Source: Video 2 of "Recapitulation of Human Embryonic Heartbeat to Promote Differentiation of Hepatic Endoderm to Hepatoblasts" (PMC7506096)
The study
The authors build a microfluidic device in PDMS (a clear silicone rubber) whose thin membranes serve as the floor of 3 mm culture wells and are driven by air pressure from chambers below. They use it to ask whether rhythmic mechanical force, modelled on the embryonic heartbeat, affects human H9 embryonic stem cell-derived hepatic endoderm cells as they are directed towards hepatoblasts with BMP4 and FGF10.

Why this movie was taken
It films cells in the device during the mechanical stimulation stage, which is applied at 0.2 Hz for four days (about days 8 to 12 of the protocol). The condition is (45, 10.4): 45 kPa inlet pressure, well 10.4 mm from the inlet. Single panel, apparently transmitted light, with no fluorescent marker. The membrane is coated with Matrigel. The exact day, frame interval, playback speed and scale are not stated, and no clock or scale bar is visible in the two frames supplied.

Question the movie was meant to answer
What do the cells on the membrane look like, and how does the cell layer behave while the air pressure is cycled?

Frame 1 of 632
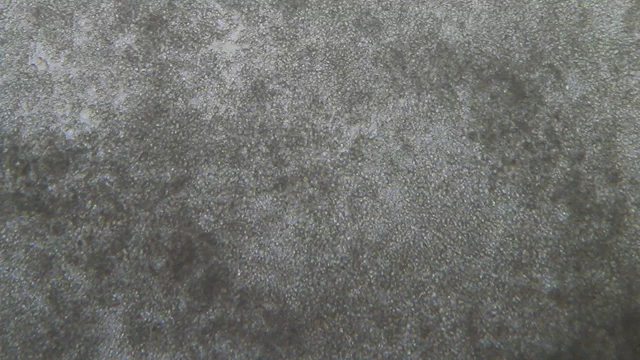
The human hepatic endoderm cells form a crowded, nearly continuous sheet on the Matrigel-coated membrane: small, bright, tightly packed granules, roughly cell-sized or smaller, fill almost the whole field. Darker patches probably mark places where cells pile up or dead cells and debris collect, since thicker material scatters more light, although uneven focus on a curved membrane could add to this. The few paler patches are probably thinner or sparsely covered.

In the embryo, hepatic endoderm thickens and buds beside the beating heart, and BMP from the septum transversum and FGF from cardiac mesoderm drive it towards hepatoblasts. Here BMP4 and FGF10 supply the chemical cues, and the membrane stands in for the heartbeat. Each pressure cycle, about 5 s at 0.2 Hz, should bow the membrane and stretch the attached sheet. In other epithelia such strain passes through integrins and cadherin junctions to actomyosin, and can alter YAP activity and gene expression; whether it does so here cannot be read from an unlabelled image.

The sheet looks intact, with no obvious tear or large detached area. One frame cannot show whether the membrane is relaxed or inflated; the test is whether the cells move and refocus together, and return, as pressure cycles.

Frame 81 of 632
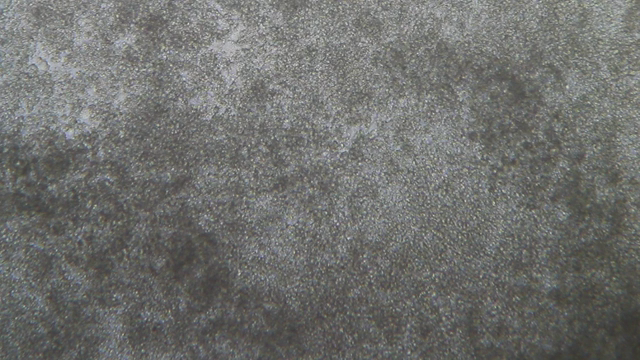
The hepatic endoderm sheet is almost at rest over this interval: the same cells, crowded dark patches and thinner pale gaps keep their positions, and slight differences in sharpness are no greater than frame-to-frame variation. Beneath that stillness the cells draw together by about 0.04%, most of it early. Such a fading inward creep looks like the last of an elastic recoil, so pressure cycling was probably already under way before the movie began.

The study's device movie, labelled 0.2 Hz, repeats every 300 frames, which puts playback near 60 frames per second if both films run alike. This interval would then last about 1.3 s, roughly a quarter of a cycle, so it could fall entirely within one steady pressure phase.

The cells show no visible migration, detachment or spontaneous contraction. That fits a sheet held by its matrix and neighbours, but does not test those attachments under strain. Any later movement shared by the whole sheet would probably come from the membrane.

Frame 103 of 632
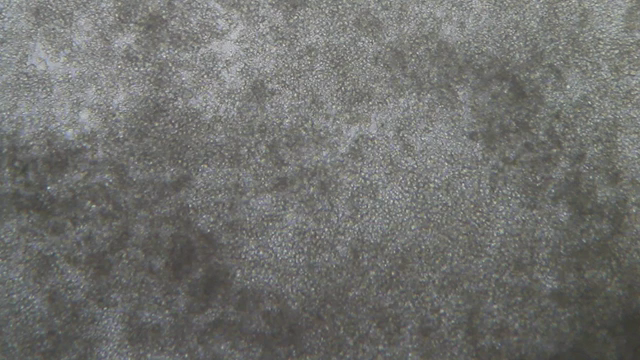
The hepatic endoderm sheet probably begins to ride the membrane here: it holds still until about frame 101, then changes focus abruptly by frame 103. Cells in the centre-right now show crisp, closely packed outlines, while those on the lower left blur, as expected if pressure moves the membrane by different amounts across the well. A focus adjustment on an already curved sheet could look similar, so the test is whether the change reverses and repeats. The direction of bowing cannot be read.

At the same moment the cells begin to move apart from a point near the middle of the field, by roughly 0.3 to 0.4% in each direction. A membrane that bows stretches its attached sheet this way, although tissue moving along the viewing axis may also be imaged slightly larger. The sheet stays continuous, with no visible tear or detachment, so integrins gripping the Matrigel and cell-cell junctions probably carry any strain.

The sharper outlines look like a cobblestone epithelium, so many of the granules described earlier are probably individual cells. The dark patches persist through the refocusing, which favours piled-up cells or debris over uneven focus.

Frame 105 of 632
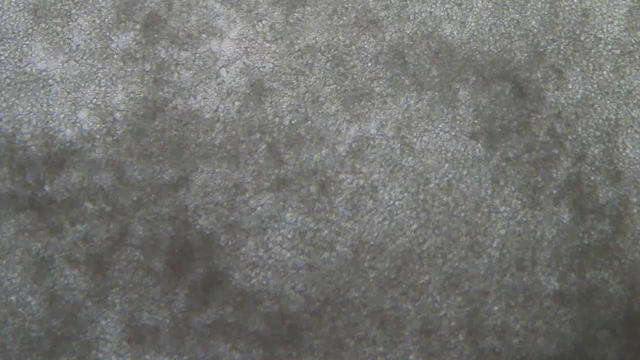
The hepatic endoderm sheet is still being carried along the viewing axis, and quickly: within two frames the sharp zone leaves the centre and lower part of the field, while the upper part, especially the upper left, stays sharper. This is what a bowed or tilted membrane would do as pressure moves it through a fixed focal plane, although turning the focus knob would sweep across a curved sheet in the same way. Return and repetition remain the test.

At ordinary video rates this takes under a tenth of a second, probably too fast for actomyosin contraction or migration, so the cells are most likely passive passengers. They continue to spread outward together, with the apparent enlargement of the sheet growing from about 0.3% to 0.9%. Part of this may be true stretch and part a change in image size as the tissue moves along the viewing axis; no cells visibly separate or detach.

The refocusing also refines an earlier reading: polygonal cell outlines now appear in and around some upper-left pale areas, so these are probably thin cell layer rather than bare membrane.

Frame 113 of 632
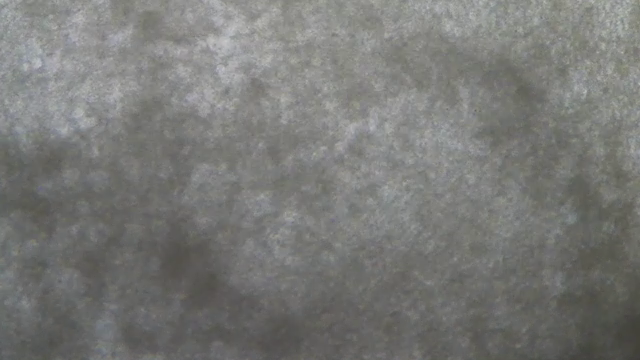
The hepatic endoderm sheet has now probably been carried right through the focal plane and is still spreading. The crisp cobblestone outlines are lost across nearly the whole field by about frame 109, with fine texture surviving longest toward the upper right. Meanwhile the cells keep moving apart at a nearly steady pace, the apparent enlargement growing from about 0.9% at frame 105 to 2.6% at frame 113. Sharpness therefore collapses early while the membrane's travel continues with only slight slowing.

The loss of outlines is optical and does not show cells rounding up or breaking junctions. The dark and pale patches spread apart in order and without tearing, so the sheet travels as a unit. The spreading is stronger toward the middle and lower right than at the upper left, as expected if a dome rises or sinks most near its centre. If so, the cells are probably being stretched, but a change in image size with depth could add to the enlargement, so the figure is not a cell strain. The sheet has not yet returned to focus, so cyclic loading is still unproven.

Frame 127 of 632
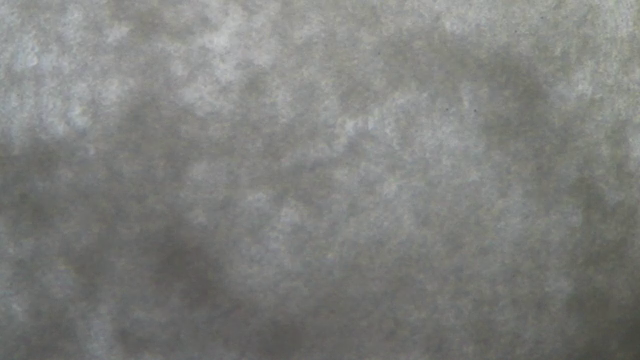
The hepatic endoderm sheet continues its outward excursion and slows, but has not yet come to rest. The remaining granular texture fades by about frame 120, while the blurred patches go on spreading apart: the apparent enlargement rises from about 2.6% at frame 113 to 3.8% at frame 121 and 4.3% at frame 127. The shrinking steps are what a PDMS membrane should show as its elastic tension approaches balance with the air pressure. A focus adjustment that was easing to a stop could look similar.

If the membrane is bowing, the attached cells are under a strain that is still rising. In MDCK monolayers stretched suddenly, stress begins to relax within the first few seconds and levels off at about a minute (PMC7029884); no such response can be resolved here. The patches move apart smoothly, so there is no sign of large-scale tearing or peeling, although small gaps between cells would be hidden by the blur. The sheet has not returned to focus, so a full cycle is still not shown.

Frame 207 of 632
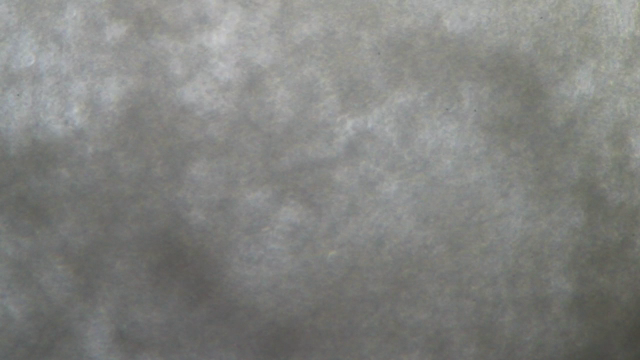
The hepatic endoderm sheet completes its outward travel early in this interval and then holds. The blurred patches creep apart for some 20 to 40 frames more, the apparent enlargement rising from about 4.3% at frame 127 to 4.9% at frame 145, then level off near 5% through frame 207. This slow tail followed by a plateau fits a PDMS membrane reaching balance at constant pressure, although an adjusted and then parked focus would look similar.

If playback is near 60 frames per second, as the 300-frame rhythm of the study's 0.2 Hz device movie suggests, the excursion so far has lasted about 1.8 s, most of a 2.5 s half-cycle.

If the membrane is bowed, the cells have passed from rising to nearly constant strain. They may be redistributing tension through actomyosin and junctions, but blur hides this. No large-scale peeling appears, and the return is still awaited.

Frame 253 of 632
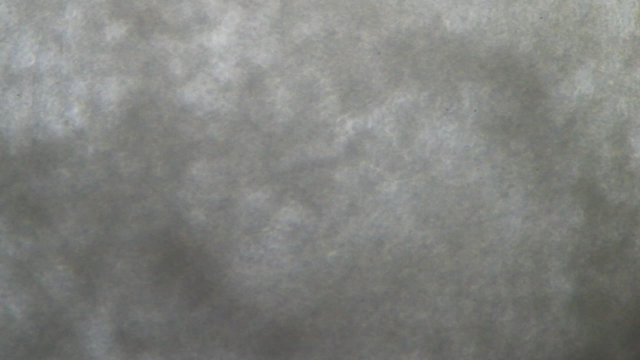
The hepatic endoderm sheet is held in its displaced position for almost all of this interval. From frame 207 to about frame 251 the blurred patches stay where they are, with their spacing constant to within a few hundredths of a percent. The membrane, if it is pressurised, therefore shows no measurable leak or creep, and the sheet shows no large-scale peeling. In the last two frames the patches begin to draw back together, by about 0.2%, so the pressure has probably just switched.

The timing fits. The outward movement began near frame 102 and this reversal comes about 150 frames later, which is the 2.5 s half-cycle of a 0.2 Hz rhythm if playback is near 60 frames per second. The study's device movie, labelled 0.2 Hz, likewise shows membranes alternating between flat and bowed with half-cycles of about 150 frames.

Any cellular response to the sustained strain remains hidden by the blur.

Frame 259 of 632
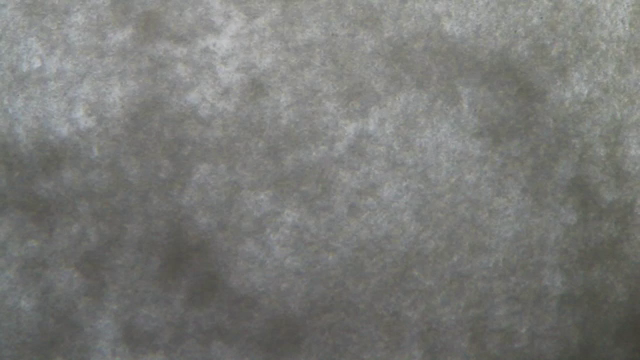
The hepatic endoderm sheet is on its return, as the membrane changes pressure and carries it back towards the focal plane. The blurred patches draw together quickly, the apparent enlargement falling from about 4.9% at frame 253 to 2.6% at frame 259, while granular texture strengthens across most of the field. The upper right, where fine texture lingered longest on the way out, is now among the most textured areas. This suggests that the sheet is retracing its path, although turning the focus knob back could look similar.

The outward and return movements start about 150 frames apart, as expected for successive half-cycles at 0.2 Hz if playback is near 60 frames per second.

The patches converge in order, without large-scale peeling after the hold. Since the sheet looked larger in the displaced state, that state was probably the bowed, loaded one, and elastic recoil of the PDMS is now unloading the cells; a change of image size with depth keeps this short of proof. Individual outlines are not yet resolved, so recovery of cell shape cannot be judged.

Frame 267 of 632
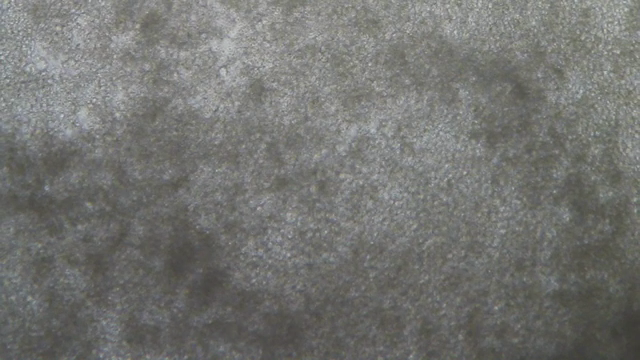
The hepatic endoderm sheet is now carried back through the focal plane, and its cells reappear as a closely packed cobblestone layer. Texture strengthens steadily through frame 263, then cell outlines sharpen up to frame 267, most clearly along the upper part of the field and at the upper left. On the way out, sharpness lasted longer in the upper field than in the centre. Its earlier return there suggests that the membrane is retracing its path in reverse, as elastic PDMS should when pressure changes, though a focus knob turned back could mimic this.

The recovered outlines support the earlier reading that their loss was optical. Where cells are sharp, they remain contiguous with no visible gaps, so their adhesions probably survived the displacement. The cells also keep drawing together, the apparent enlargement falling from about 2.6% to 0.8%. The lower field is still softer and the spacing not fully recovered, so the return looks incomplete, and repetition is yet to be shown.

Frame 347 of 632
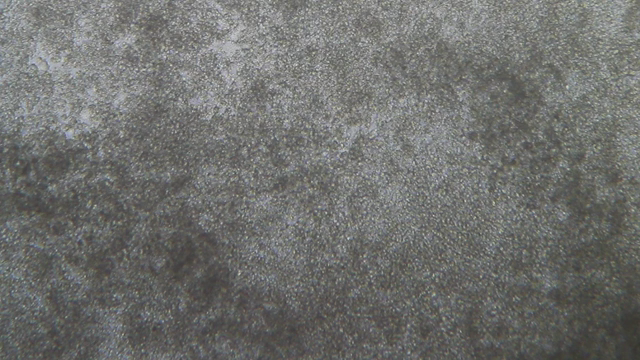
The hepatic endoderm sheet completes an out-and-back excursion and comes to rest, probably in the same membrane state as at the start. Fine texture returns across the field by about frame 280, including the crowded lower left that lagged at frame 267. The cobblestone outlines have given way to the bright granules of the opening frames, the reverse of the outward sequence, so most granules are probably cells acting as tiny lenses slightly off focus.

The cells finish with a slow recoil. Their spacing is within about 0.3% of its earlier resting value at frame 279, 0.05% at frame 305 and 0.01% at frame 347. The same faint creep was present when the movie opened, which supports an earlier cycle before filming. Such complete recovery suggests that the Matrigel-bound sheet returned elastically with its PDMS support, with no visible new gap or peeled area, although small junction rearrangements would escape detection. The expanded state was probably the loaded one, but that is not proved.

One reversal still does not exclude refocusing by hand. If half-cycles last about 150 frames, the next outward movement should begin near frame 403.

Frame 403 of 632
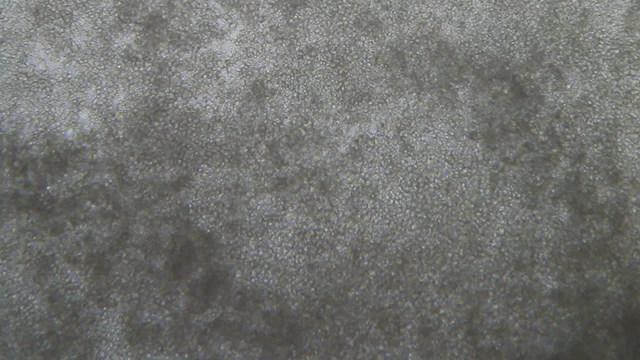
The hepatic endoderm sheet is probably being driven out again by the air pressure, starting a second filmed cycle. The cells rest without visible drift until about frame 401. By frame 403 those in the centre-right show cobblestone outlines while the crowded lower-left region blurs, and the cells have already moved apart by about 0.4%, the same pattern seen at frame 103.

This repetition was the missing test. Two matching outward phases 300 frames apart, with a return between them at the midpoint, strongly favour pneumatic cycling over refocusing by hand. The study's device movie, labelled 0.2 Hz, keeps the same 300-frame period, so playback is probably near 60 frames per second and the half-cycles are even.

The sheet starts its second excursion from the spacing it had before the first, and with no new gap, so the PDMS and its Matrigel-bound cells probably behave elastically from one cycle to the next. Any adaptation of actomyosin or junctions over four days of such loading lies beyond these few seconds.

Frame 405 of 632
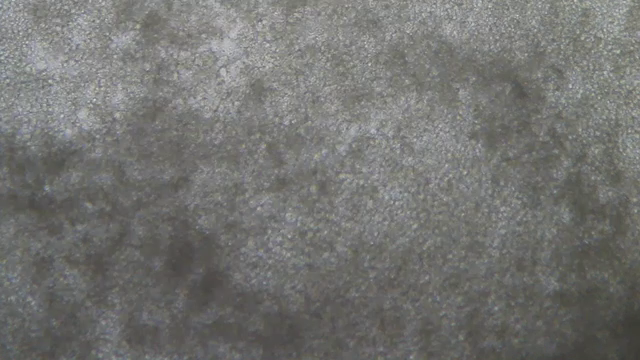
The pressure cycle is now moving the hepatic endoderm sheet through the fast part of its second outward stroke. Cell outlines in the centre and lower field soften, while those in the upper field, especially the upper left, stay sharper. The cells spread outward from about 0.4% to 1% beyond their resting spacing. The same sweep occurred at frames 103 to 105, so the membrane is repeating not only its displacement but also its path and speed, which further weakens the case for refocusing by hand.

With one 5 s cycle every 300 frames, this step takes only about 33 ms. If this is the loading stroke, the pull starts abruptly and builds over a fraction of a second, rather than swelling as a smooth pulse. In recordings from other cells, Piezo1 activates with a time constant of about 4 ms (PMC5063965), whereas actomyosin remodelling takes seconds or longer; neither is visible here. The patches move apart in step and no large-scale peeling appears, so the cells still seem to travel passively with the membrane.

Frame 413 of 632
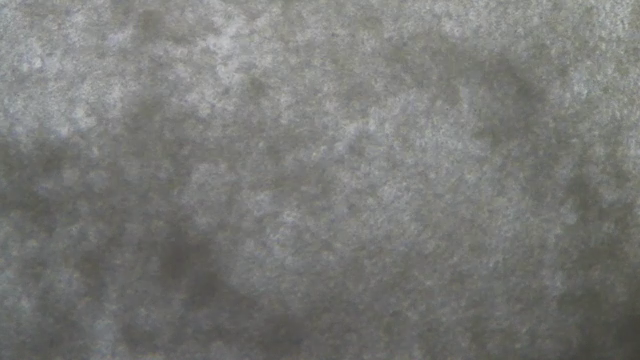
The pressure stroke has now carried the hepatic endoderm sheet through the focal plane for a second time, and the membrane is still travelling. Most cell outlines are lost by about frame 408, but the cells continue to spread at a nearly steady pace, from about 1% to 2.6% beyond their resting spacing, matching frames 105 to 113.

The cells at the upper right again keep fine texture longest, and spreading in the first stroke was weaker in the upper field than in the middle and lower right. These upper cells may travel less because they lie nearer the clamped rim of the well, or they may simply start at a different height. If travel does vary across the well, cells in the same sheet probably experience different strains, which could matter for how uniformly they respond.

The dark and pale patches separate in order, so the repeated stroke causes no visible large-scale peeling, though the blur would hide small junctional gaps. If the rhythm is regular, the sheet should start back near frame 553.

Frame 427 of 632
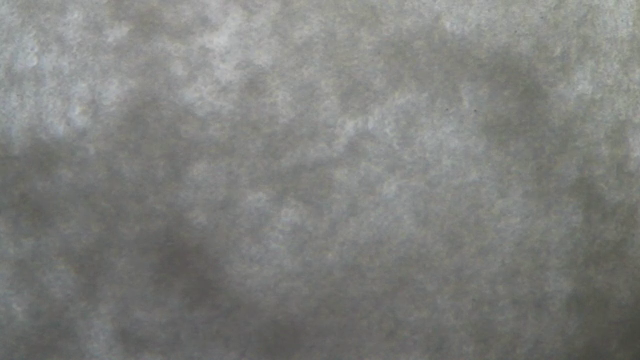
The hepatic endoderm sheet slows towards the end of its second outward stroke as the membrane probably nears balance with the air pressure. Remaining granular texture, including much of that at the upper right, fades by about frame 420, yet the blurred patches are still separating: the apparent enlargement reaches about 4.3% at frame 427, the same as at frame 127. The membrane's response therefore repeats after 300 frames, with no obvious cycle-to-cycle change.

The stroke is longer than the loss of focus suggests. It reached about 2.6% after roughly 11 frames and is still creeping after 25, or about 0.4 s at 60 frames per second. If this is the loading stroke, the cells feel a fast rise with a long tail, so strain is still increasing when their outlines have already vanished. The blur hides any cellular response, but the patches separate smoothly, so no large-scale peeling is visible.

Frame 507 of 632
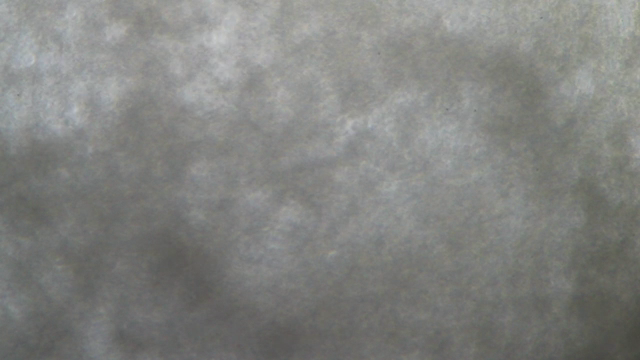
The hepatic endoderm sheet finishes its outward creep and enters a second hold, with the membrane probably at near-constant pressure. The blurred patches move slightly farther apart until about frame 450, adding roughly 0.6%, then stay in place through frame 507 with the apparent enlargement near 5%. The first excursion ended with the same slow tail and the same enlargement, so repeated loading causes no visible softening, leak or large-scale peeling.

The steadiness describes the PDMS support more than the cells. A thin cell layer probably pulls too weakly to shift a pressurised membrane noticeably, so actomyosin could be tensing or relaxing, and junctions rearranging, without any sign here. If this is the loaded state, strain has been nearly constant for only about the last 55 to 60 frames, or 1 s at 60 frames per second. The return predicted near frame 553 is not yet due.

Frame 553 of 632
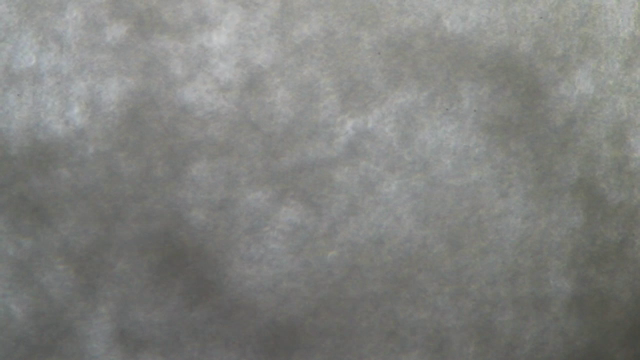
The hepatic endoderm sheet stays in its second hold until about frame 551, with no measurable leak or creep: its blurred patches keep their places and spacing as they did before frame 251. By frame 553 they begin to draw together, so the membrane has probably just started its recoil. No large-scale peeling appears.

The excursion that began near frame 402 thus lasts about 150 frames, the same as the first. An air supply switched at fixed intervals would produce such matching half-cycles. If the expanded state is the loaded one and playback is near 60 frames per second, the cells have been under strain for about 2.5 s, nearly constant for the last 1.7 s. In MDCK monolayers, stress relaxation runs from the first seconds to about a minute after a step stretch (PMC7029884). If these cells behave similarly, each hold would allow only the early part of that relaxation before the load is released; it cannot be seen through the blur.

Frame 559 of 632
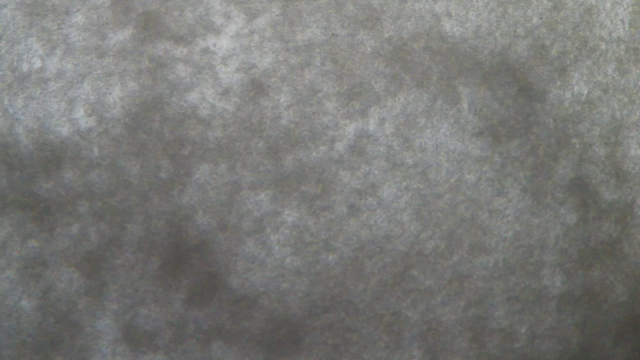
The hepatic endoderm sheet is on its second return, on schedule, as the membrane moves back after the pressure switch. The blurred patches draw together, losing about half of their outward spread by frame 559. Granular texture strengthens and extends across most of the field, with the upper right again among the most textured regions.

The first return began near frame 253, so both the outward and return strokes now repeat at 300 frames. This makes refocusing by hand very unlikely and fits a timed air supply, at 0.2 Hz with playback near 60 frames per second.

If the expanded state is the loaded one, elastic recoil of the PDMS is now relieving the cells' strain, and their Matrigel adhesions must follow it back. The patches converge in order, so no large-scale peeling is visible after a second hold. Individual outlines are still unresolved, so recovery of cell shape and junctions cannot yet be judged.

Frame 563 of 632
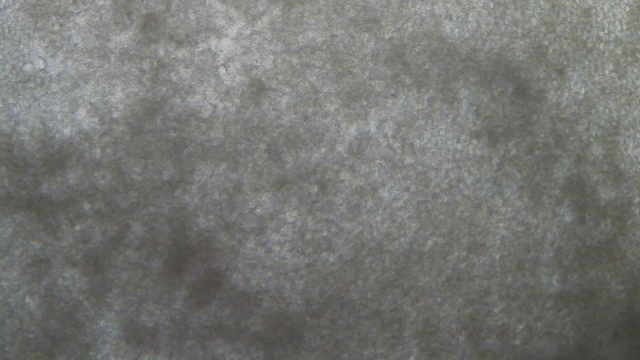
The membrane is carrying the hepatic endoderm sheet steadily back towards the focal plane on its second return stroke. Granular texture strengthens between frames 559 and 563, and the cells along the upper field and at the upper right begin to show fine, closely packed outlines. The crowded lower-left region stays softer. The apparent enlargement falls from about 2.5% to 1.5%. The first return was at the same stage by frame 263, so the timing and the spatial order repeat after 300 frames, as expected of an elastic membrane following the same air-pressure change.

A few bright bodies at the upper left gain clearer edges and move inward with their neighbours. They look rounded here and could be loosely attached or dead cells, but pale gaps seen slightly out of focus could look the same. The patches converge together, so no sliding or large-scale peeling is visible. If this is unloading, the cells' strain is falling over a fraction of a second, probably too quickly for much actomyosin remodelling. Junctions cannot be judged until the outlines sharpen further.

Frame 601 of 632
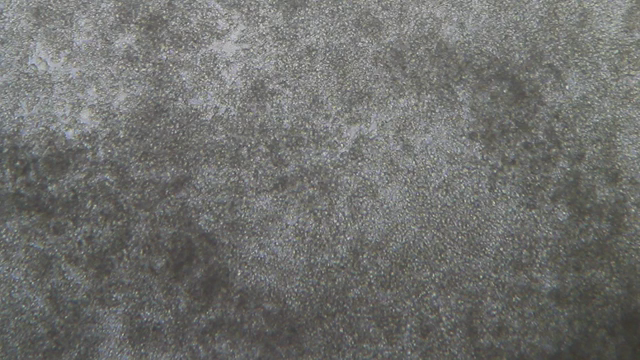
The hepatic endoderm sheet completes its second out-and-back cycle and settles into the resting state of the opening frames. Cobblestone outlines return across much of the field by frame 569. The crowded lower left catches up by about frame 582, as outlines give way to bright granules. The cells recover about 95% of their spacing roughly 30 frames after the pressure switch, or 0.5 s at 60 frames per second, then creep the last few tenths of a percent to within 0.05% by frame 601. This fast-then-slow recoil is expected of PDMS approaching a new pressure balance.

The patches are back in register with no visible new gap, so Matrigel adhesions and junctions probably survived both cycles, although small slips would be missed. The bright bodies at the upper left now look more like irregular cell edges around pale, thin or bare areas, so their rounded appearance was probably optical.

If this is the unloaded state, the cells have a rest of about 2 s between pulls. The next outward stroke would fall near frame 702, beyond the movie's end.

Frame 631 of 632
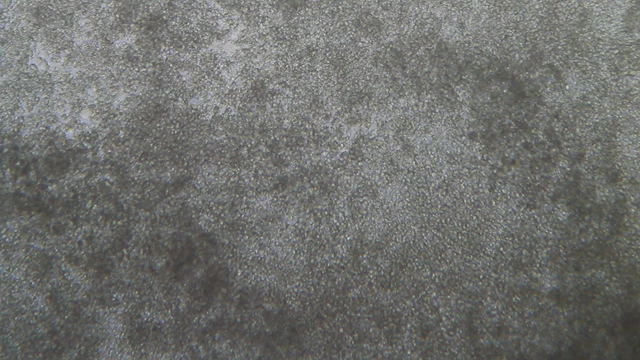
The hepatic endoderm sheet stays near rest to the end of the movie, with its membrane probably at steady pressure between strokes. From frame 601 to frame 631 the same bright granules, crowded dark patches and pale gaps keep their places, and sharpness only flickers. The faint last recoil continues, from about 0.05% to 0.02% beyond the earlier resting spacing, as in the first return. The cells show no visible spontaneous contraction or retraction from the pale gaps, so any lasting effect of these two strokes on the sheet is too small or too slow to see here.

Across the movie, the sheet rides two matching out-and-back strokes, appears about 5% larger in each direction when displaced, and returns in register. It therefore stays attached and probably deforms elastically with the PDMS. How much of the 5% is cell stretch, and how much is a change in image size with depth, is not shown; nor is any change of fate. In A549 lung cells on cyclically bowed PDMS membranes, nuclear YAP and TAZ rise (PMC11321861). Any push towards hepatoblasts would build up through signalling and gene expression over the four days, and would need marker measurements to detect.

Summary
Human hepatic endoderm cells form a crowded, nearly continuous cobblestone layer on a Matrigel-coated PDMS membrane that stands in for the beating heart. The layer rests until about frame 101, then leaves focus within a few frames while its cells spread outward from near the middle of the field. The spreading slows and levels off near frame 150, when the sheet appears about 5% larger in each direction. It holds there until about frame 252 and is largely back by 280, with a faint recoil beyond frame 300. A matching cycle follows: outward from about 402, level near 450, held until about 552, largely back by 582, then rest to frame 631. The 300-frame period is 5 s, or 0.2 Hz, if playback is near 60 frames per second. The study's device movie, labelled 0.2 Hz, has the same period.

Air pressure probably bows the membrane, and the cells follow passively through matrix adhesions and junctions. Their spacing returns to within about 0.02% of rest, so the PDMS and its cells probably recover elastically. The expanded state is probably the loaded one. Part of the 5% may be a change in image size with depth, so it is not a measured cell strain; cell tension and fate changes are not visible.

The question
The movie answers this partly. Frames 1, 347 and 631 show a dense, granular layer with crowded dark patches and pale, thin or bare areas; frames 103 and 267 resolve cobblestone outlines. Frames 207 and 507 show the layer displaced out of focus, with its patches spread apart in order. The layer moves as a unit and returns twice, without visible tearing, large-scale peeling or spontaneous contraction. The repeated timing makes pneumatic cycling far likelier than refocusing by hand.

It does not show the direction of bowing, how much of the apparent 5% enlargement is true stretch, whether small junctional gaps open, or whether four days of force promote hepatoblast fate.

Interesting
Cells may feel a fast rise and then a hold. The outward spread reaches about two thirds of its final value in roughly 16 frames (0.3 s) and levels off after about 45 to 50 (0.8 s), leaving a plateau of about 100 frames (1.7 s). The return is quicker, two thirds complete in about 10 frames. Fast onsets could favour stretch-gated channels, while holds allow some tension to relax. Compare square and smooth pressure waves at matched strain, with calcium imaging and Piezo1 inhibition.

Strain may differ across the layer. Spreading is stronger in the middle and lower right than at the upper left (frames 103 to 113), and focus sweeps between regions in the same order each cycle. Confidence is moderate for a domed or tilted membrane, low for unequal cell strain. Track beads in three dimensions to separate stretch from change in image size, then map YAP and hepatoblast markers by position.

Cell layering may be uneven. Dark patches persist through refocusing, so piled-up cells or debris are likelier than a focus artefact; confidence is moderate. Thicker regions could shield upper cells from strain or limit their access to BMP4 and FGF10. Confocal stacks with nuclear, viability, AFP and HNF4A staining, plus unstimulated controls, would test this.

